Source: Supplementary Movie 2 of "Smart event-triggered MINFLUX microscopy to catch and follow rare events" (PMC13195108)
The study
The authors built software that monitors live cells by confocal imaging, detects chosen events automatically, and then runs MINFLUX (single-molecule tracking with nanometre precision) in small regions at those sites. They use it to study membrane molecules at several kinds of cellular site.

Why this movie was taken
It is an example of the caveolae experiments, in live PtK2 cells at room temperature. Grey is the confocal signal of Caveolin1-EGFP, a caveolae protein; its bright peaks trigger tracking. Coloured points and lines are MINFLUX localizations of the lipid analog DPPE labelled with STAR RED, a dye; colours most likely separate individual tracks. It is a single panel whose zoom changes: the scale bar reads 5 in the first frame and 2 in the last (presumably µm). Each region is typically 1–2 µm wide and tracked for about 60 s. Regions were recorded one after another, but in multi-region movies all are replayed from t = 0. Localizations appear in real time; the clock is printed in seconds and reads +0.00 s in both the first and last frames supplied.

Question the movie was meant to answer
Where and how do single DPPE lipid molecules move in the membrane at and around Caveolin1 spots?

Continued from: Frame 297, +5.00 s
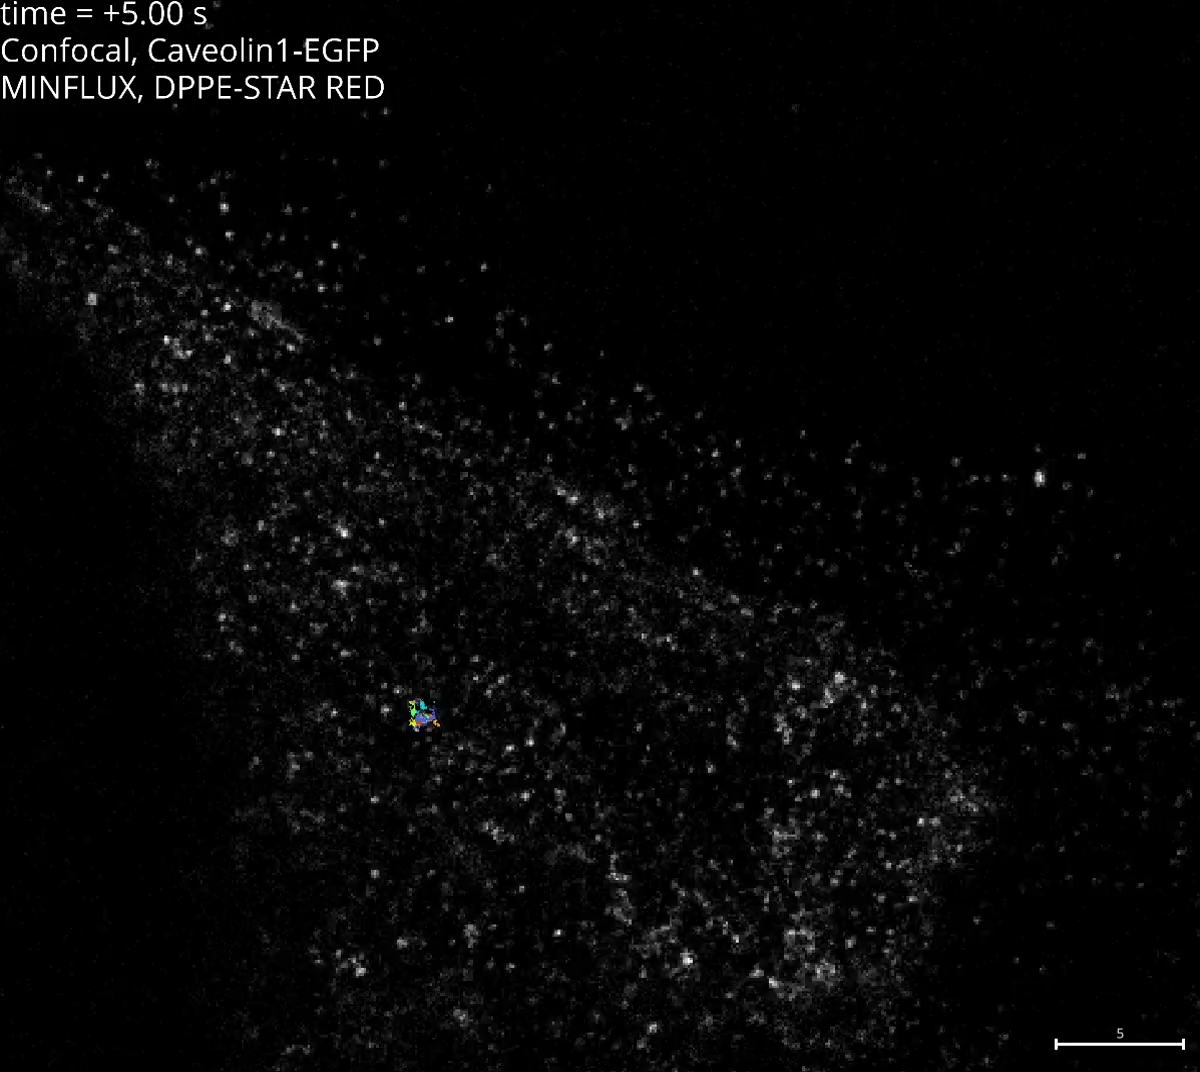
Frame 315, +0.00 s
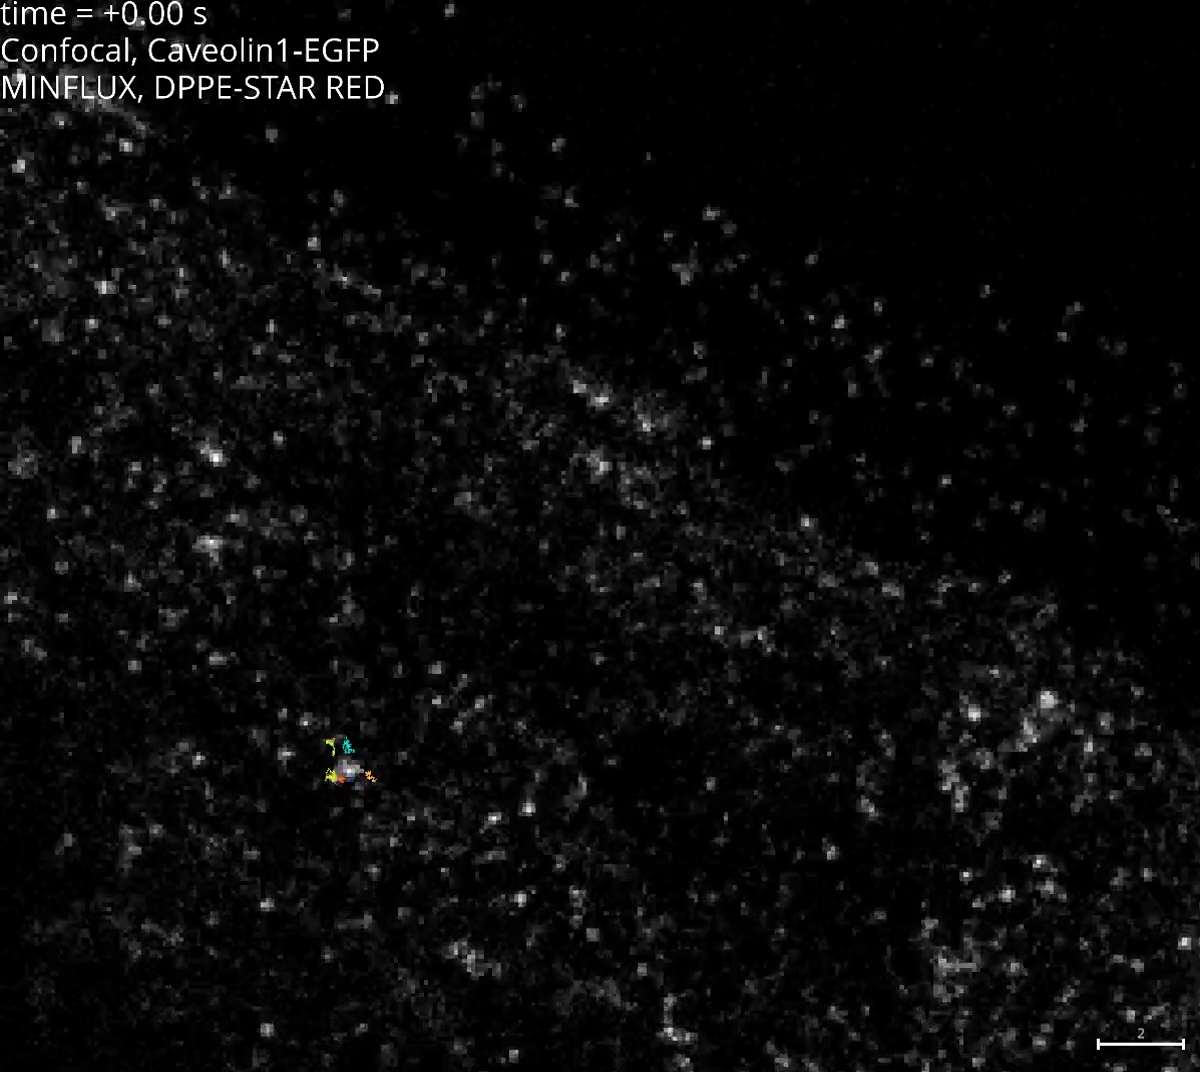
DPPE lipids cannot be said to have moved here: the display resets from 5 s to zero and then stays there while the view closes in on the fourth site. Its tracks thin by rewinding, not by release. The same Caveolin1-EGFP snapshot is simply enlarged, so it says nothing about whether caveolae moved.

The reset does expose the site's geometry. Opening DPPE tracks lie around a bright Caveolin1 patch, about 0.2–0.75 µm from its peak and on several sides, with little drawn on the peak itself. That ring is weak evidence for exclusion, because by 5 s tracks had already covered the centre. Lipid therefore probably reaches this caveolin-rich membrane within seconds, although passage over it and entry into a pit look alike in projection. The site sits several micrometres inside the cell margin and its patch looks fairly isolated, so any arrest on the peak would be easier to link to caveolin than at the third site.

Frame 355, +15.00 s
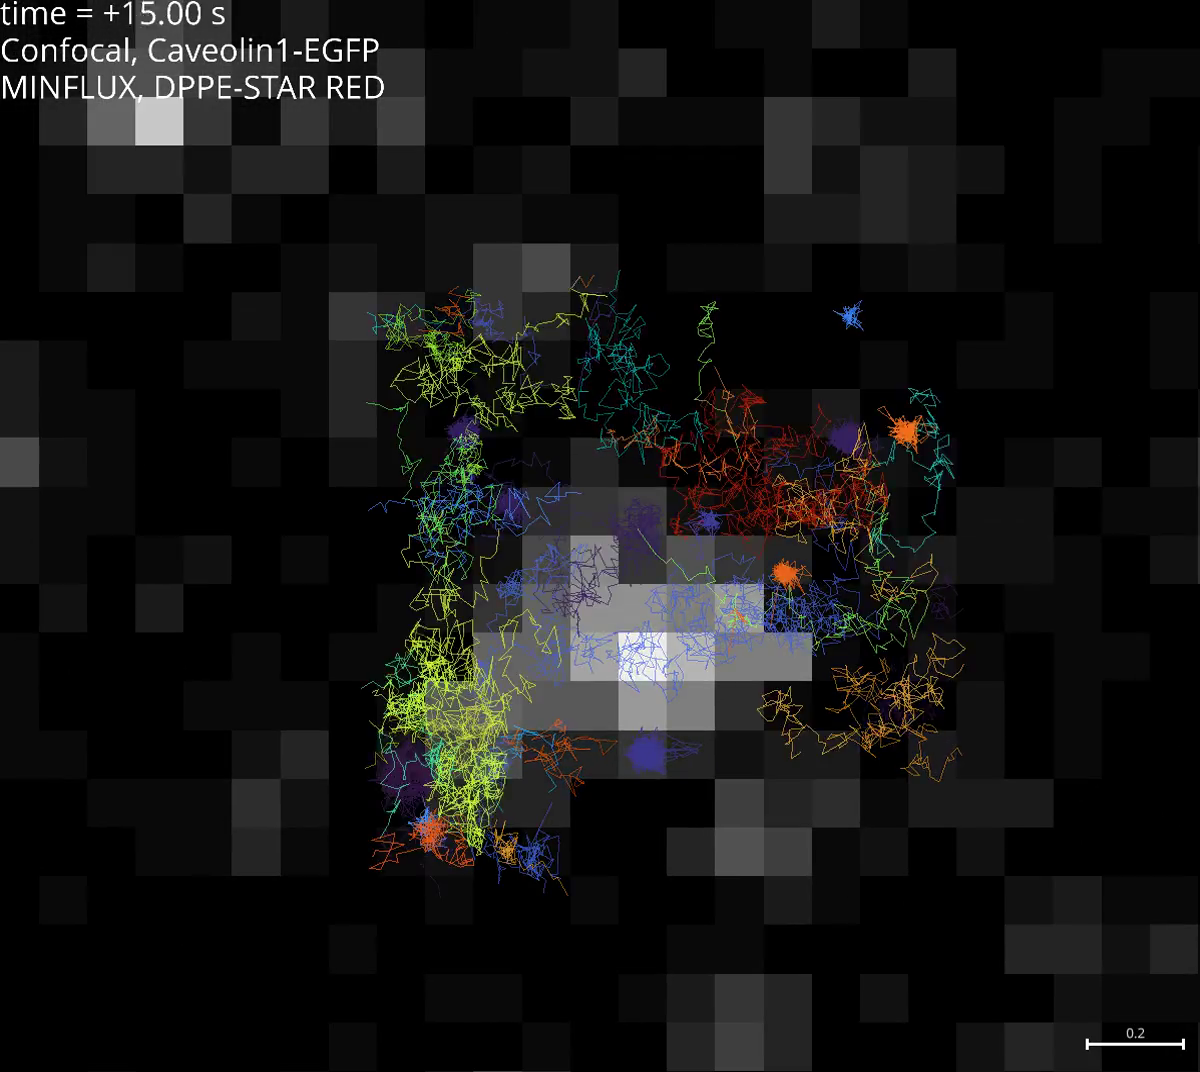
DPPE lipids at the fourth site sweep through the Caveolin1 patch within 3 s, as the previous note expected. A wandering path, or several similarly coloured ones, spans about 0.75 µm and crosses the brightest caveolin without a knot there, so passage outweighs trapping so far. Arrest instead occurs around the peak: one dense knot, present from the start, lies about 0.2 µm away at the patch's edge, and another, dense by 1 s, lies about 0.35 µm away on its flank. Either could be a caveola at the margin or another trap; knots 0.6–0.8 µm away lie over little caveolin.

By 15 s, dense wandering tracks fill a strip along one side of the patch, and another fills roughly 0.45 by 0.3 µm beside it. The latter suggests temporary corralling by cortical actin, whereas the strip borders the tracking window's edge. The patch measures about 0.7 by 0.4 µm and probably contains several caveolae.

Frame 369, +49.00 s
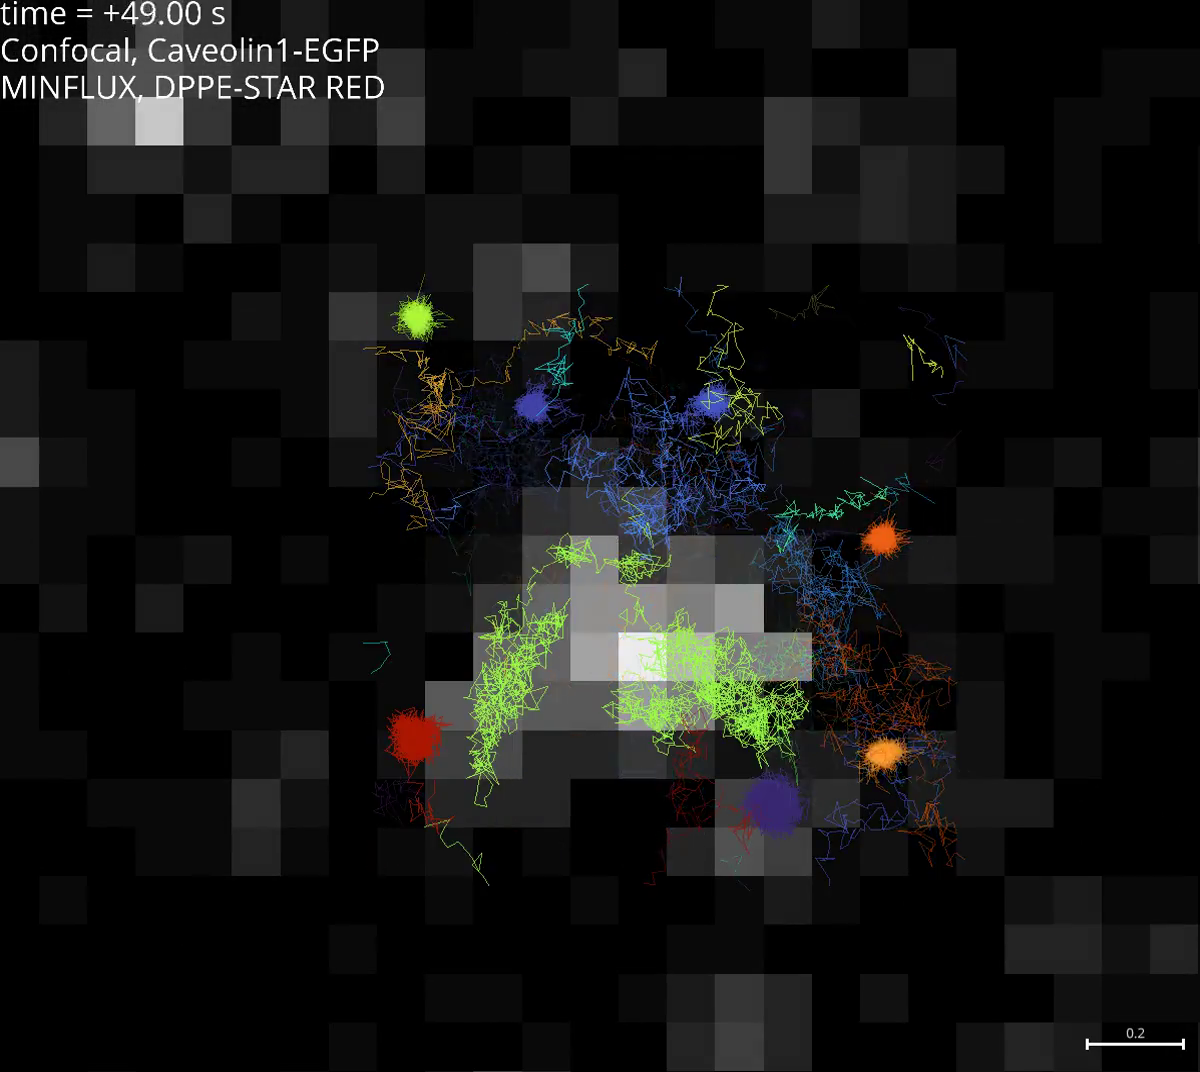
DPPE lipids keep crossing the fourth site's caveolin, and by the end one appears to linger there. Wandering tracks cover the patch and its flank by 19 s. Between 45 and 49 s a single-coloured, dense path spanning about 0.65 µm follows the patch: a narrow band along one edge, a thin link over the top, then a crowded area about 0.4 by 0.3 µm beside the peak. If this is one lipid, it is retained without being arrested, perhaps by caveolar necks, curved membrane or cortical actin. The band lies inside the tracking window, so the window's edge did not shape it. Other lipids crossed the gap earlier, so exclusion is unlikely.

New tight knots, about 0.1 µm wide, lie roughly 0.4–0.85 µm from the peak, mostly over little caveolin. They do not clearly reuse the knot positions seen at 15 s, which favours short-lived traps or stuck probe over fixed traps here. Another path overlaps one knot and extends well beyond it, so capture is again not inevitable.

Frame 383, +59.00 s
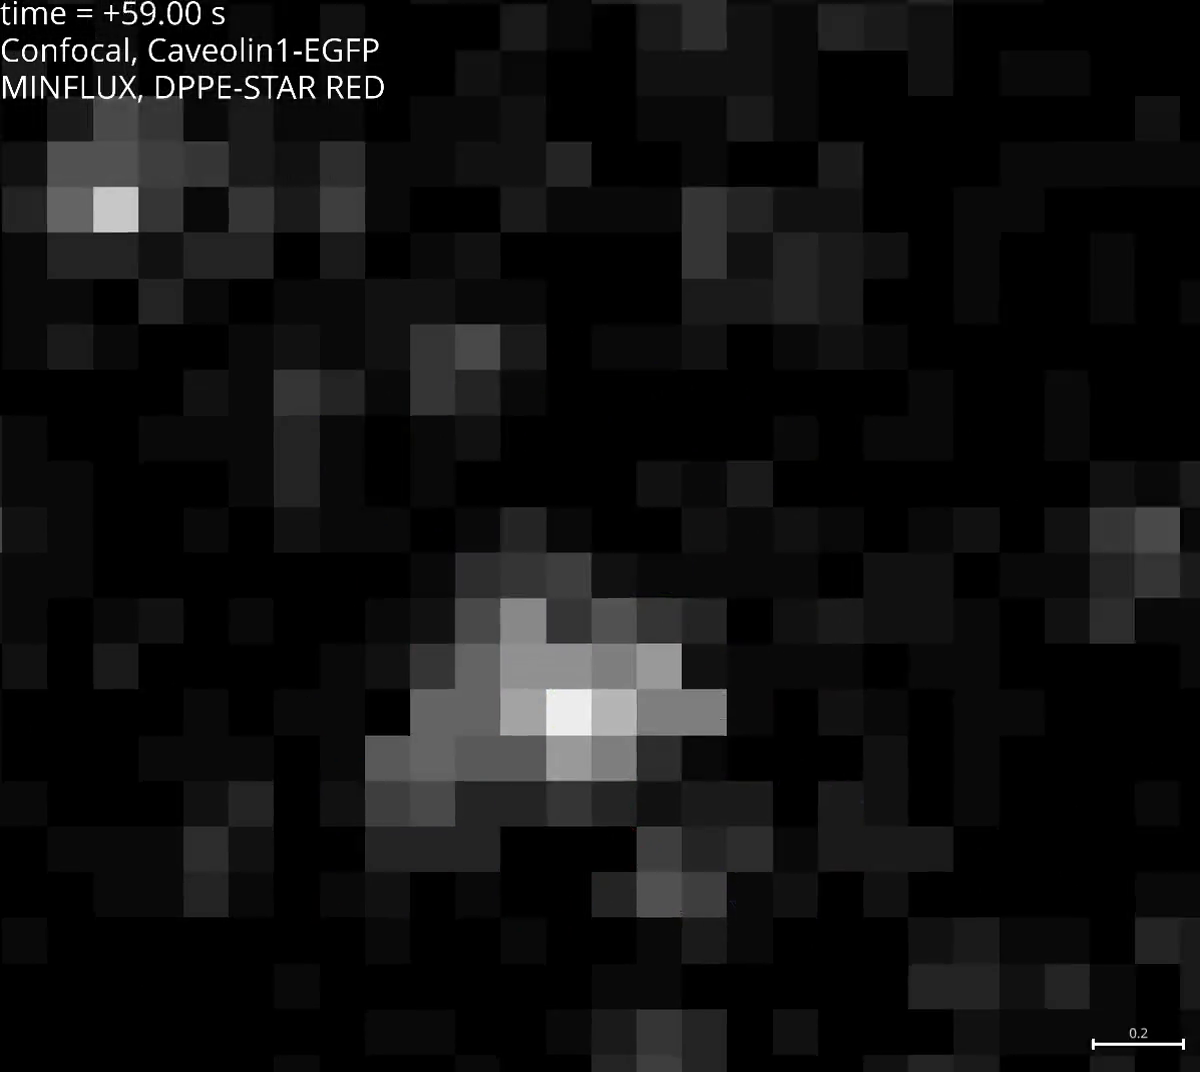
DPPE lipids still pass through the fourth site's caveolin in its last ten seconds, this time without lingering. By 55 s a sparse path, from one lipid or several with similar colours, runs over the patch's flank close to the peak and on to dim membrane beyond, spanning about 0.8 µm. It crosses the area where the earlier track was crowded, so that crowding was not imposed on every lipid; transient binding or a short-lived corral could explain the difference. It also overlaps a large knot beyond the patch without forming a dense knot there, so capture is again not inevitable.

By 59 s another wandering path covers about 0.25 by 0.3 µm of caveolin-poor membrane, roughly 0.3 µm from the peak. The crowded track gains nothing obvious after 49 s, through escape, bleaching or loss of tracking. One knot shrinks as older localizations expire, not because its lipid is held more tightly. All tracks then vanish by display, exposing an irregular Caveolin1 patch that probably contains several caveolae.

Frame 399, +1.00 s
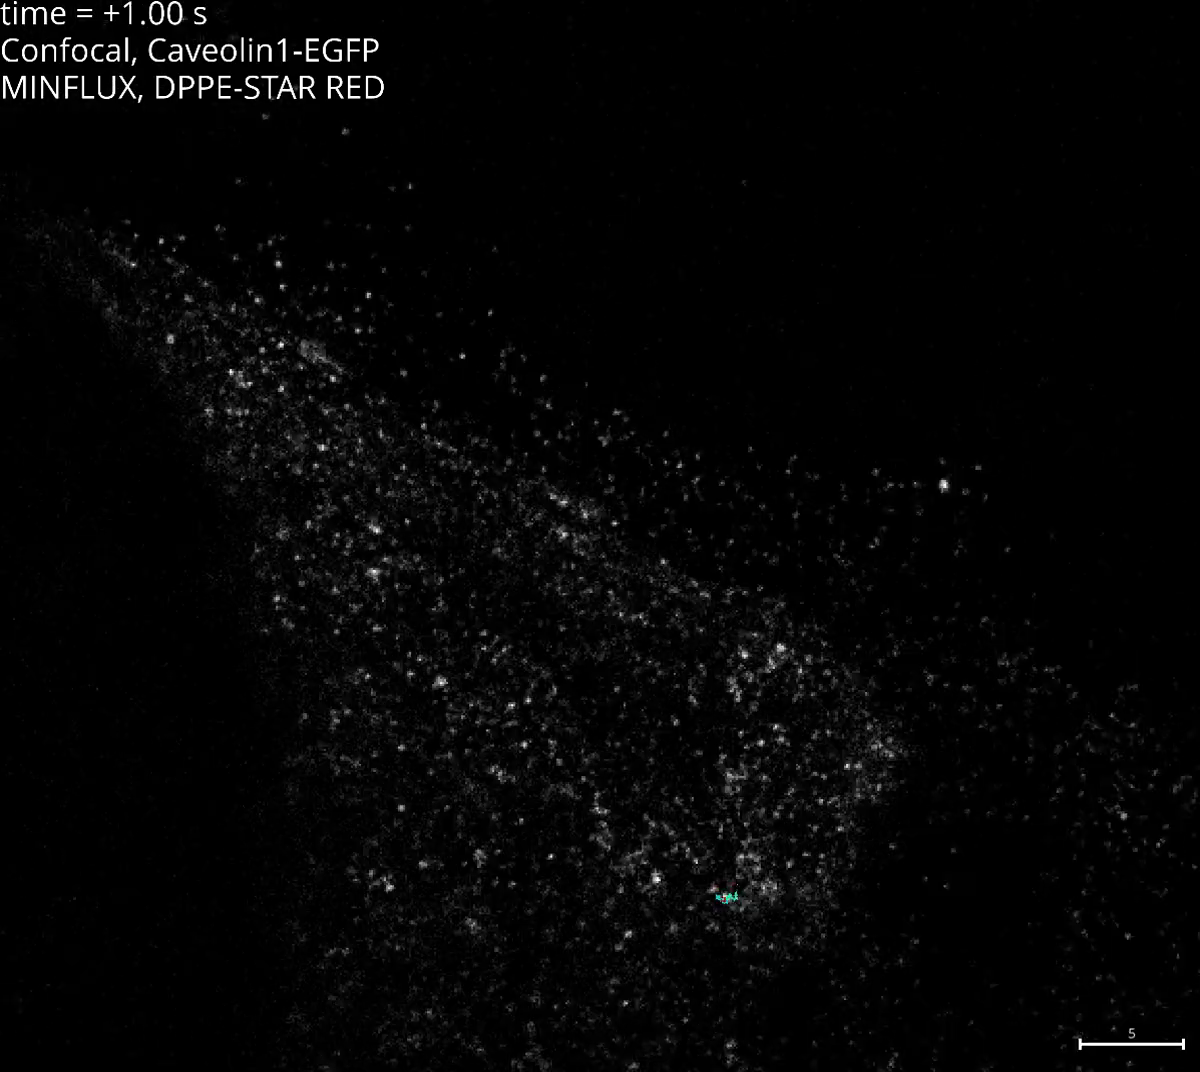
DPPE lipids at an apparently fifth site already cover about 1 µm of membrane by 1 s. Most of the visible track area shares one similar hue, so either one lipid is diffusing fast or several with similar colours started together. In other cells, DPPE analogs that are not held typically travel about a micrometre in a second, which fits. Dense tracks were drawn even at clock zero at earlier sites, though, so the clock cannot give a precise speed. Held molecules cannot be separated from wanderers at this magnification.

The site lies roughly 17 µm from the fourth, in a crowded group of Caveolin1 puncta near the far end of the caveolin-rich cell body. Lipids here may meet several caveolae within a micrometre, making any arrest harder to assign to one of them.

The fourth site adds no lipid behaviour as the clock runs back from 59 s, and the caveolin pattern is the same snapshot, so caveola movement remains untested.

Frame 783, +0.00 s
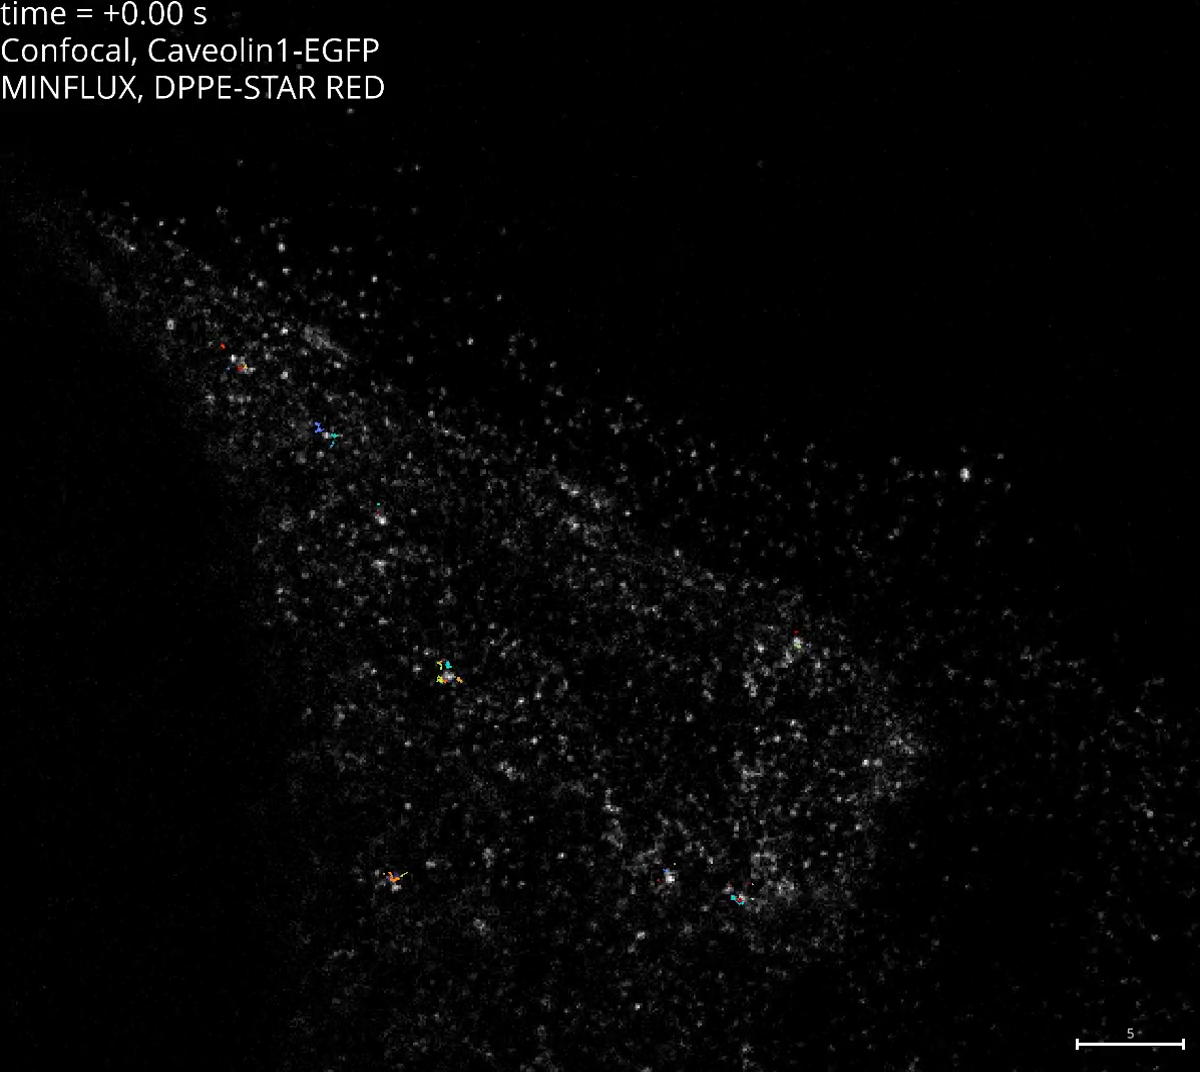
DPPE lipids are held repeatedly on caveolin at the fifth site, where such arrest is clearest so far. By 1 s a path is crowded into about 0.2 µm on the Caveolin1 patch. Between 41 and 55 s three differently coloured knots form within about 60 nm of one another on the patch's shoulder, 0.25–0.3 µm from its peak, as a fixed trap, perhaps a caveola, would produce.

The other recordings vary. At the sixth, knots lie about 0.25–0.8 µm from a compact punctum, yet by 30 s a wandering path covers the punctum itself. At the seventh, tracks are few and none clearly crosses the brightest caveolin in 60 s; with so little sampling this is only weak evidence of exclusion. At the eighth, paths cross the patch by 3–5 s and again by 57 s, while one spot about 0.4 µm from the peak holds differently coloured tracks between zero and 8 s, suggesting a trap outside bright caveolin.

All eight sites then appear together at clock zero, spanning roughly 35 µm of this PtK2 cell. They were recorded one after another, so this says nothing about synchrony, and nearness to caveolin reflects the trigger rather than DPPE accumulation.

